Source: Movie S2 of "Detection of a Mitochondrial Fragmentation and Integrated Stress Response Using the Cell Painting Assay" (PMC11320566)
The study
The authors use the Cell Painting assay, an image-based profiling method in which cells are stained with several dyes and many features are measured, to compare what small molecules do to human U-2OS osteosarcoma cells. Here they follow up selected compounds by looking at mitochondria directly.

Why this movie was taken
It follows living U-2OS cells treated with 30 µM ciclopirox, a metal ion chelator (label in frame: "Cic. 30µM"). One day before treatment the cells were given CellLight Mitochondria-GFP BacMam 2.0, so green marks mitochondria. No other marker is described. Single panel, confocal microscope, 37 °C and 5% CO2. The printed clock runs from 00:00 to 24:00, read as hours:minutes; 289 frames over 24 h suggests about 5 min per frame (calculated, not stated). No scale bar is visible in the frames shown. Companion movies show a 0.5% DMSO control and another compound, GSK-J4 (2 µM).

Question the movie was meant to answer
Does the mitochondrial network change during 24 h with 30 µM ciclopirox, and if so, how and when?

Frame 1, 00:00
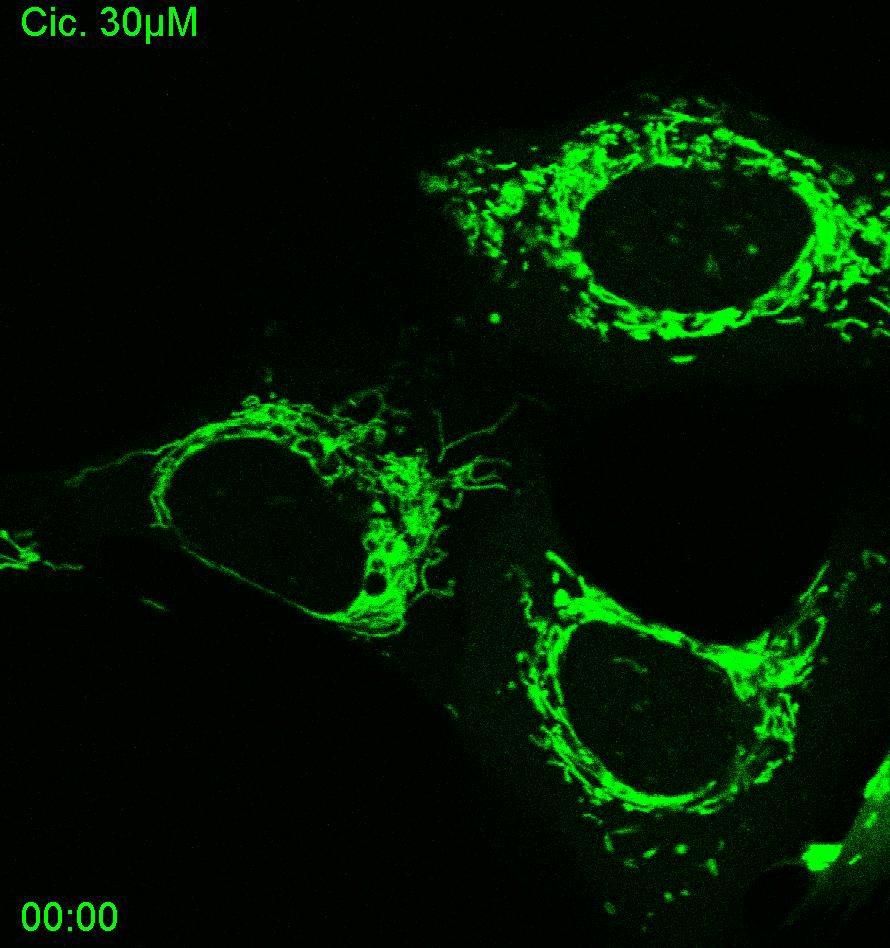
These U-2OS cells keep their mitochondria as a dynamic network: mitofusins and OPA1 fuse the membranes, DRP1 divides them, and motors carry the organelles along microtubules. The BacMam reporter is imported into the matrix, so GFP shows the organelles' shape and position, not their membrane potential or respiration. Ciclopirox binds iron, which the respiratory chain needs in its iron-sulfur clusters and haems, and which ribonucleotide reductase and the HIF prolyl hydroxylases also need. In other cells, iron chelators can cause fragmentation and mitophagy, so the test is whether this network holds its shape over 24 h.

At clock zero the network looks largely intact, with mitochondria crowded around each unlabelled nucleus, but the cells already differ. The left cell has long, thin, branched tubules reaching into its periphery, with some loops near the nucleus. The upper cell has many shorter rods, and the lower cell has perinuclear tubules plus scattered short pieces. Those pieces could be separate organelles or tubules leaving the optical section. The differences probably reflect ordinary variation and reporter level, though an early drug effect can't be excluded without a pre-treatment frame. Each cell is therefore best compared with its own start; later fragmentation would be clearest in the left cell.

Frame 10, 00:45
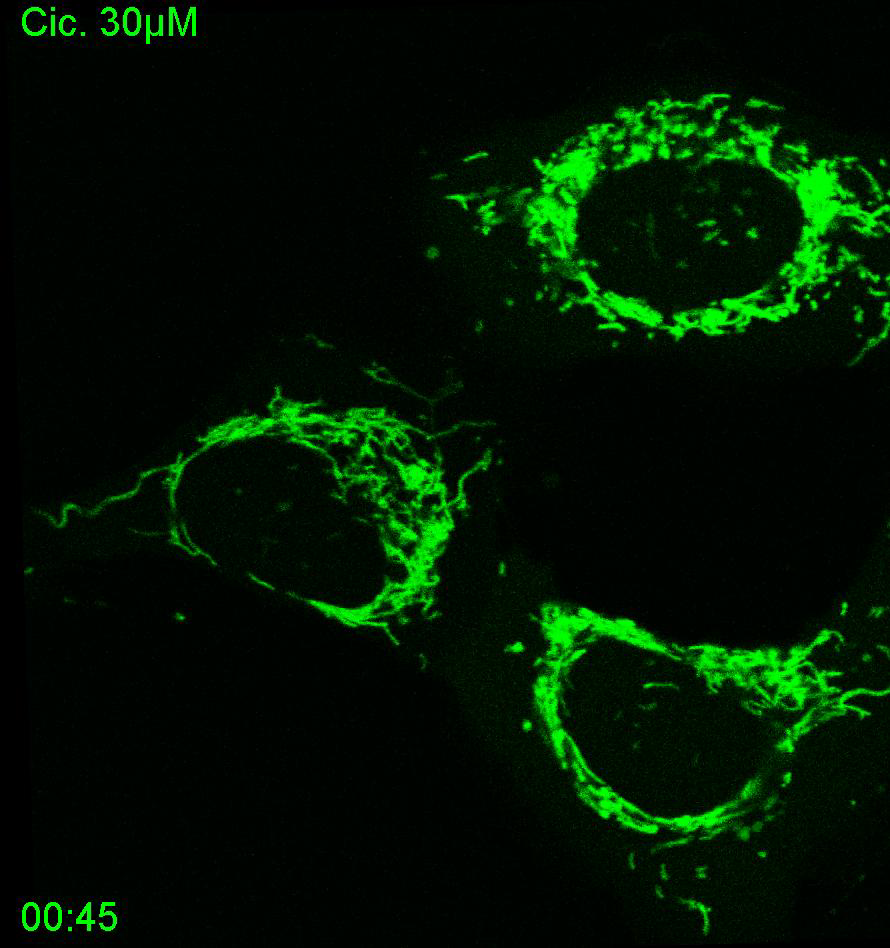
The mitochondria keep moving and remodelling over these 45 minutes without collapsing into fragments, so transport and the balance of fusion and fission appear to be working. The left cell, the most sensitive test, still has long branched tubules. Those at its edge change course and reach between frames, as expected of mitochondria pulled along microtubules, and one thin tubule now extends far into its tapering process. A rounded, reporter-free gap ringed by mitochondria at the end of its nucleus holds its place until about 00:35 and then closes in. It lasts too long for a chance crossing of tubules, so mitochondria were probably packed around a vesicle.

The upper cell changes most: its outlying mitochondria on the side toward the left cell thin out gradually, while those at both ends of the nucleus become more densely packed. This may be a modest retreat toward the nucleus, but a small focus shift could contribute, since more short mitochondria now appear across the nuclear area. Its rods were short from the start, so this is not new fragmentation.

Chelation may already have begun, but existing iron-sulfur and haem proteins could probably sustain the network for hours.

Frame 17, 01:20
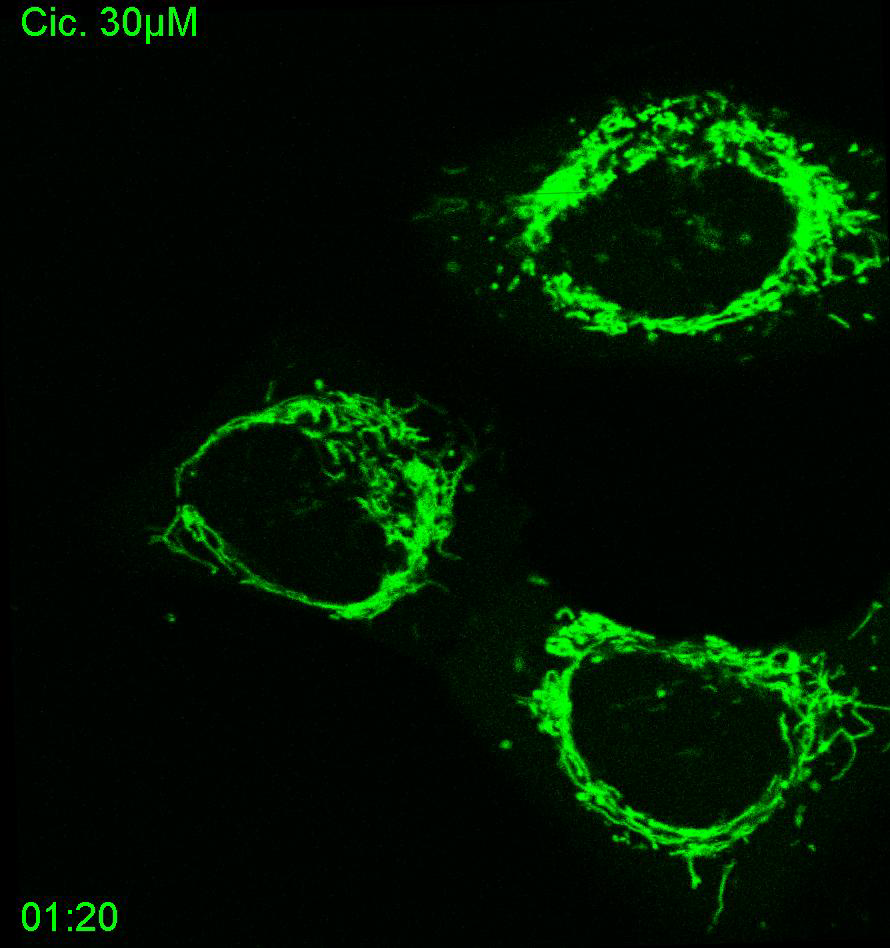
The left cell withdraws its tapering process and carries the mitochondria back with it, keeping them tubular. The faint reporter haze that fills the process still reaches far out at 01:10, but by 01:15 its outer part has gone. In the same five minutes the long tubule folds into loops beside the nucleus, ending as a short tuft at 01:20. The cell margin and its organelles therefore move together, so retraction of the process explains the change better than dynein-driven transport within a fixed arm. Tubules on the opposite side also reach less far. The balance of fusion and fission need not have changed.

The lower cell argues against a uniform retreat: thin tubules still extend and curl at its edge. In the upper cell, a gap opens in the perinuclear mitochondria at the end facing the left cell, probably as organelles shift around the nucleus. Those overlying its nucleus dim, consistent with the focus change suspected earlier. A few small rings in the upper and lower cells could be curled tubules; their persistence would matter more than their appearance. Nothing yet shows network-wide fragmentation.

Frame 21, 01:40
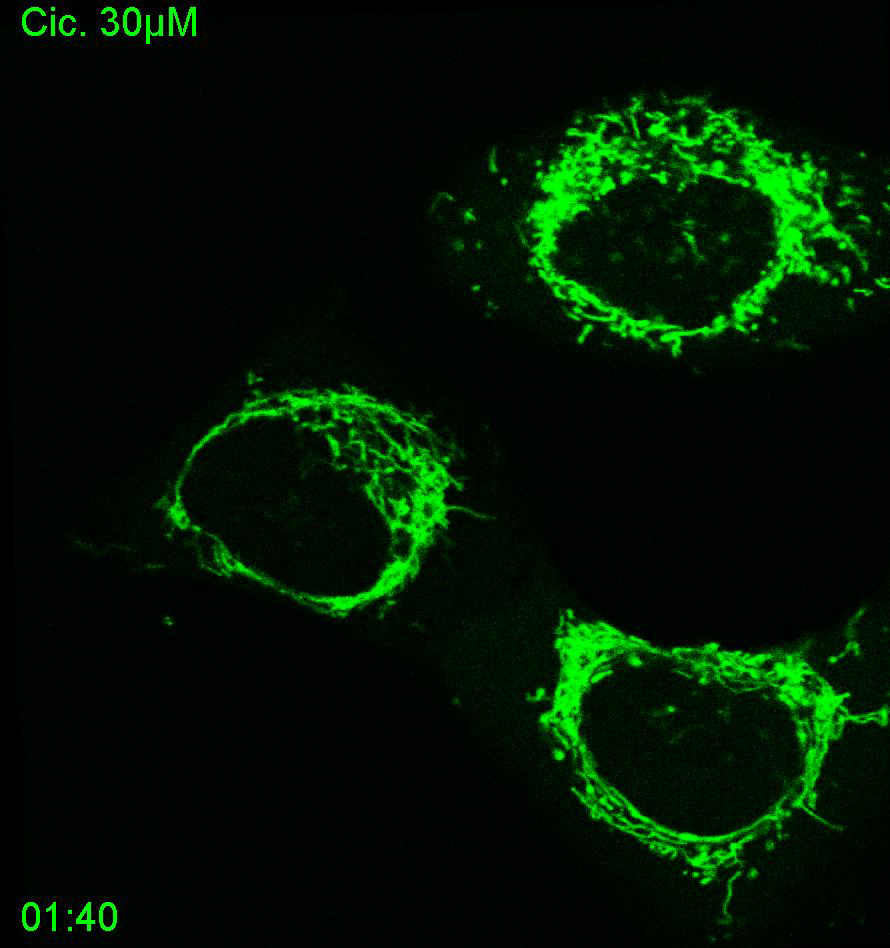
The left cell regrows its tapering process and sends mitochondria back into it, so the retreat at 01:20 now looks like a reversible edge movement rather than the start of a collapse. The process's faint haze advances again from 01:25, and a thin tubule grows out of the tuft with it. By 01:35–01:40 faint mitochondrial segments lie well beyond the tuft, probably carried outward by kinesin along microtubules as the arm extends. Their faintness and apparent separation could mean that they lie partly outside the optical section, so they don't demonstrate fission. Nearer the nucleus the tubules remain long and interlinked.

In the upper cell, mitochondria fill the gap at the nuclear end facing the left cell by about 01:30 and keep it closed, which supports local reshuffling. The lower cell loses some of its curled peripheral tubules but keeps thin extensions, while mitochondria crowd at its corner toward the left cell. The distinct small rings seen at 01:20 do not persist, favouring transient curling over swelling.

No progressive change is yet attributable to ciclopirox.

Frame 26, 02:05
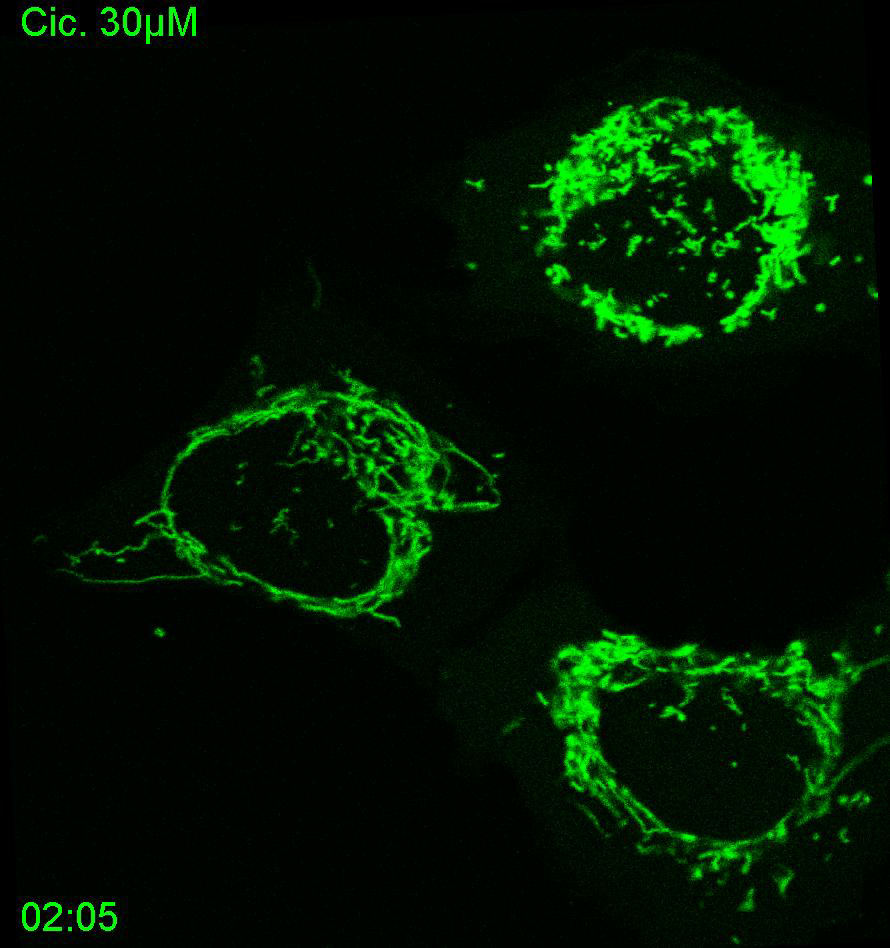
The left cell keeps pushing mitochondria outward as long, unbroken tubules. By 02:00–02:05 two continuous strands run from the perinuclear network into its tapering process, so the faint segments seen there at 01:40 were probably parts of tubules lying outside the section. On the side facing its neighbours, a short tubule lengthens from 01:45 and becomes part of a pointed loop by 02:05. Outward transport along microtubules therefore still works, and fission does not dominate in this cell.

Short mitochondria sharpen over the nuclei of all three cells from 01:45. Such synchrony favours a small focus shift over new organelles or simultaneous fission. The upper cell's perinuclear ring becomes discontinuous from 01:50, reopening the gap facing the left cell that had seemed closed. The lower cell's ring also looks less smoothly tubular, with more short pieces beyond it, though long strands still leave its far side. Mild early fragmentation in these two cells is possible, but the changed optical section could explain much of it.

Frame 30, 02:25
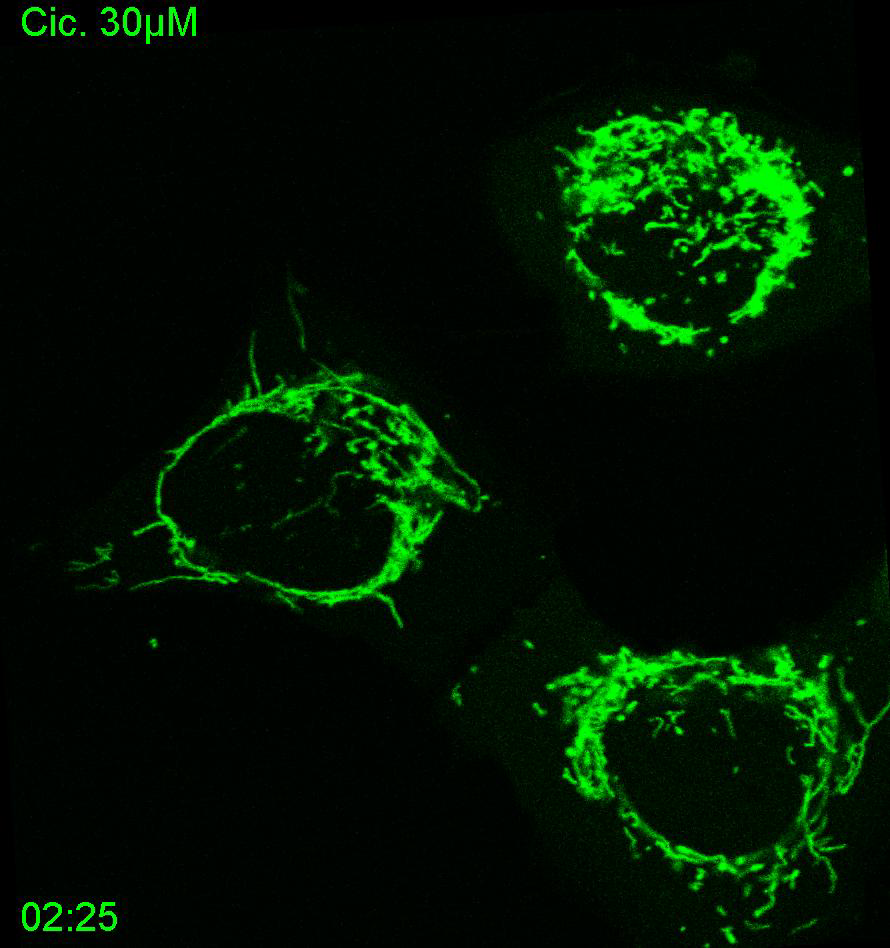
The upper cell appears to be drawing in its margin on the side toward the left cell. The faint haze that fills its cytoplasm, probably reporter not yet imported, becomes more compact by 02:15–02:25. The outlying mitochondria on that side largely disappear as more short, curved ones collect over the nucleus. Partial rounding or ordinary edge retraction could explain this, with focus contributing; nothing yet shows mitotic entry or drug toxicity.

This cell's perinuclear ring is continuous at 02:10, broken at 02:15 and largely rejoined at 02:20. The lower cell's ring also looks smooth again at 02:10, and long tubules extend from its far side. This weakens the suggestion of early fragmentation at 02:05.

The left cell extends two thin tubules from its upper flank by 02:10, so outward transport persists. In its tapering process, however, the strands separate into curled pieces by 02:25. Local fission is possible, but similar segments earlier proved reversible.

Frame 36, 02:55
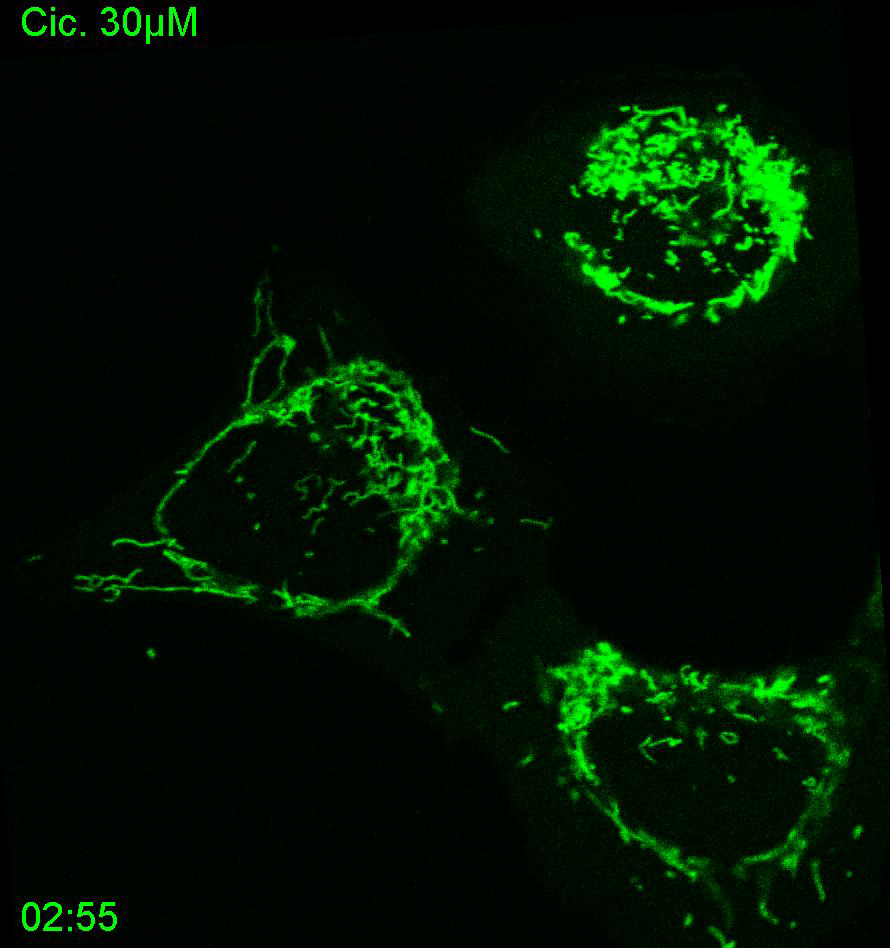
The left cell still both joins and sheds mitochondrial tubules, so its network remains dynamic rather than breaking down. The curled pieces in its tapering process give way to long strands by 02:45–02:55, which weakens the suggestion of local fission there. On the side facing the upper cell, a single thin tubule lies just off the network at 02:45 and moves farther out by 02:55. Fission followed by outward transport is plausible, though its connection could lie outside the section.

The upper cell's cytoplasmic haze spreads again from 02:40, so the margin withdrawal noted at 02:25 looks like reversible edge movement rather than rounding. Its mitochondria don't follow: the perinuclear gap facing the left cell stays open from 02:40.

The lower cell's ring is smooth and tubular at 02:40, but by 02:55 is thinner and patchy, with more short pieces. Some are blurred, so a focus shift could explain part of this; persistence would favour fragmentation.

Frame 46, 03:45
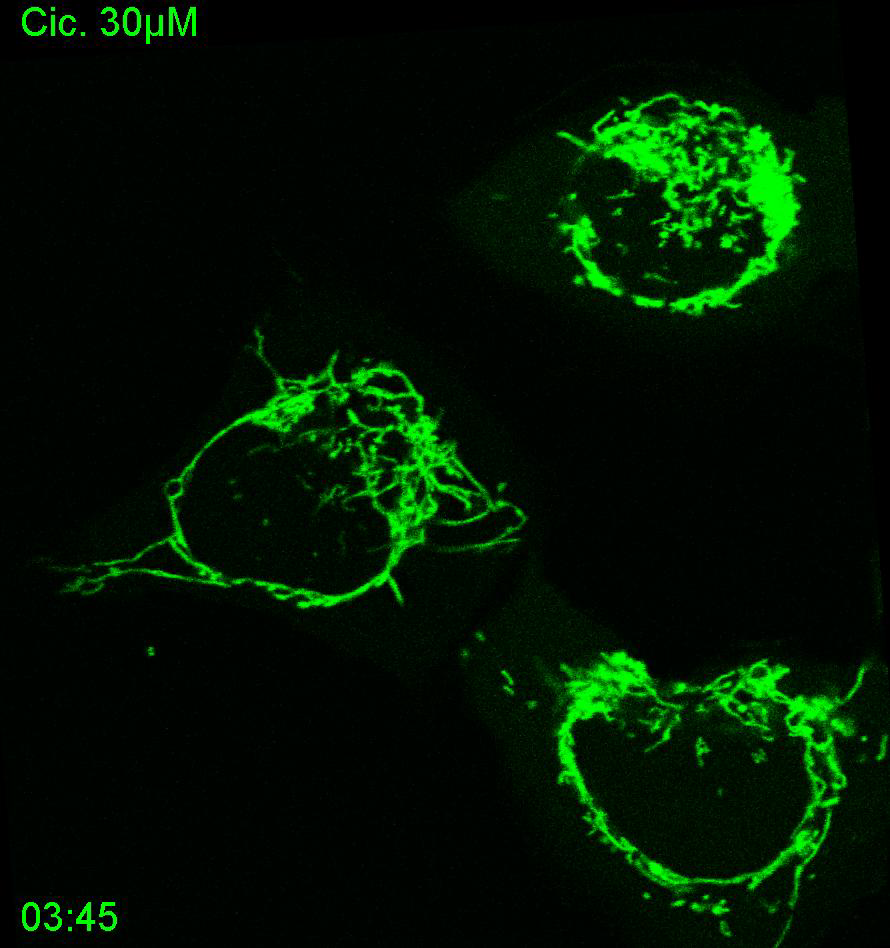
The left and lower cells are keeping or extending connected mitochondrial tubules, so nearly four hours of ciclopirox hasn't tipped either toward lasting fragmentation. On the left cell's side facing its neighbours, short outlying pieces are still present at 03:20. From 03:30 long tubules reach out from the network, and by 03:45 they form a broad loop near the cell margin. Outward transport with fusion of the outlying pieces is plausible, though some links may simply have entered the optical section. The strands in its tapering process also remain long.

The lower cell's ring is smooth at 03:05, patchy and blurred at 03:20, and continuous again by 03:45, so the patchiness noted at 02:55 was probably a focus effect rather than fragmentation.

The upper cell briefly lines its perinuclear gap with a few mitochondria at 03:30, but the gap is open again by 03:35. Many of its mitochondria stay short and curved, much as they began. Mild hyperfusion in the other two cells is possible but unproven.

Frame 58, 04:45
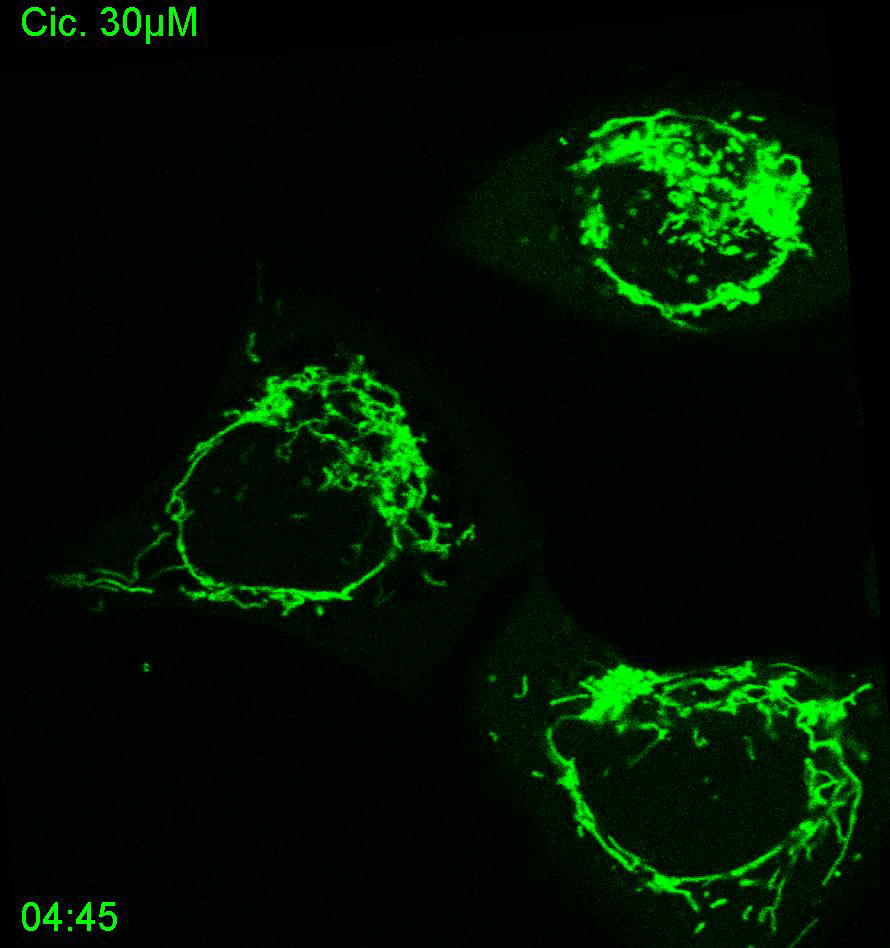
The left cell is pulling back the mitochondria that had reached toward its neighbours, so the broad loop noted at 03:45 was another temporary excursion. The loop narrows by 03:55, shrinks to a short tip by 04:25, and ends as a tuft with a few separate pieces beyond it. Retrograde transport is probable, with fission of some tubules possible. Strands still occupy the tapering process, though their links to the perinuclear network look less continuous.

The lower cell does the opposite: mitochondria bridge the dip in its perinuclear ring by 04:15, perhaps as the nucleus changes shape or position, and by 04:35–04:45 more thin tubules fan out on its far side. Outward transport therefore persists.

In the upper cell, mitochondria over the nucleus look shorter and more granular at 04:35–04:45 than the curved, linked rods of 03:55. This could be early fragmentation, but fewer were in view at 04:15–04:25, so focus may contribute. The opposite behaviours argue against a uniform ciclopirox response so far.

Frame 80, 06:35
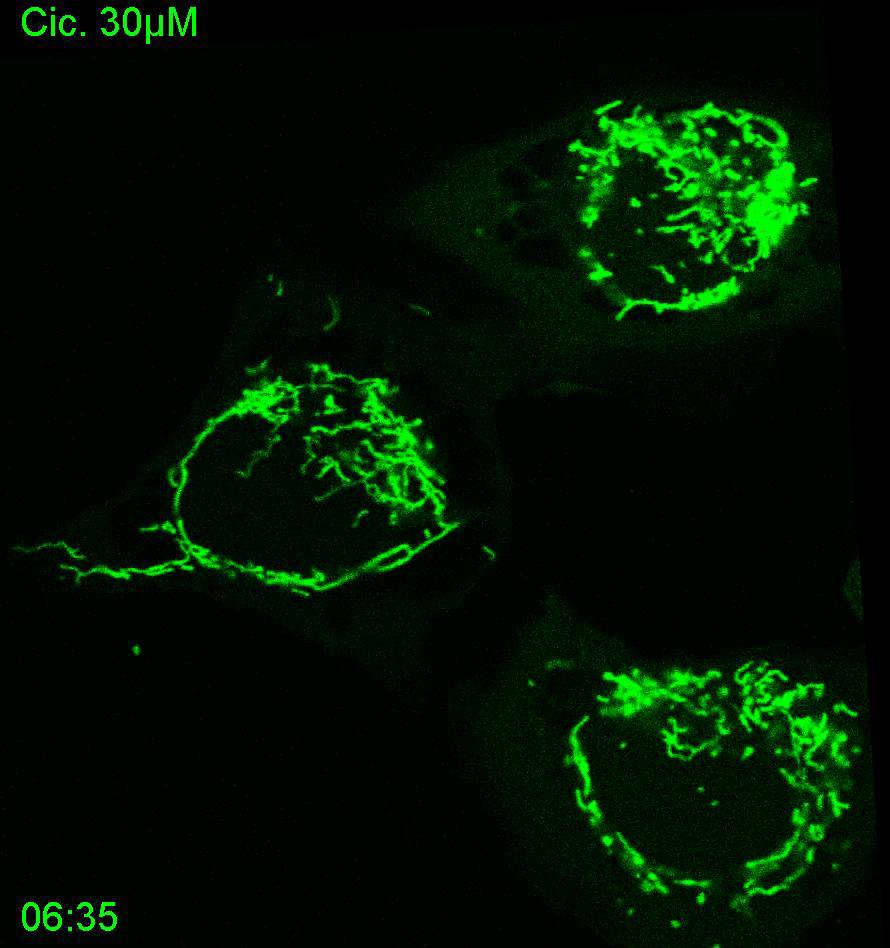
All three cells are forming compartments that exclude the reporter. In the upper cell, small rounded voids dot the cytoplasmic haze at both ends of the nucleus by 05:05–05:25, and those toward the left cell are larger by 06:35. The left cell opens voids beside its perinuclear tubules by about 05:25; by 06:10–06:35 large ones flank its nucleus, separated by thin bridges of cytoplasm. In the lower cell, a void in the corner toward the left cell is evident by about 06:00 and distinct by 06:20. DMSO-treated cells show no comparable voids, which favours a treatment effect. Iron chelators expand the endoplasmic reticulum into large vacuoles, with lipid droplets, in breast cancer cells [PMC5883539]. Swollen endosomes, lysosomes or macropinosomes are also possible; no membrane marker decides.

The mitochondria stay largely connected. The upper cell's perinuclear ring, continuous at 05:40, breaks into beads from 06:00, but curved rods persist over its nucleus. The lower cell keeps long far-side tubules until about 06:10, shortened by 06:20, and its ring separates into short segments by 06:35; more fission, less fusion or focus could explain that. The left cell keeps long tubules in its process, and from about 05:45 others run along a cytoplasmic bridge between voids to a pointed tip. Its network is not fragmenting.

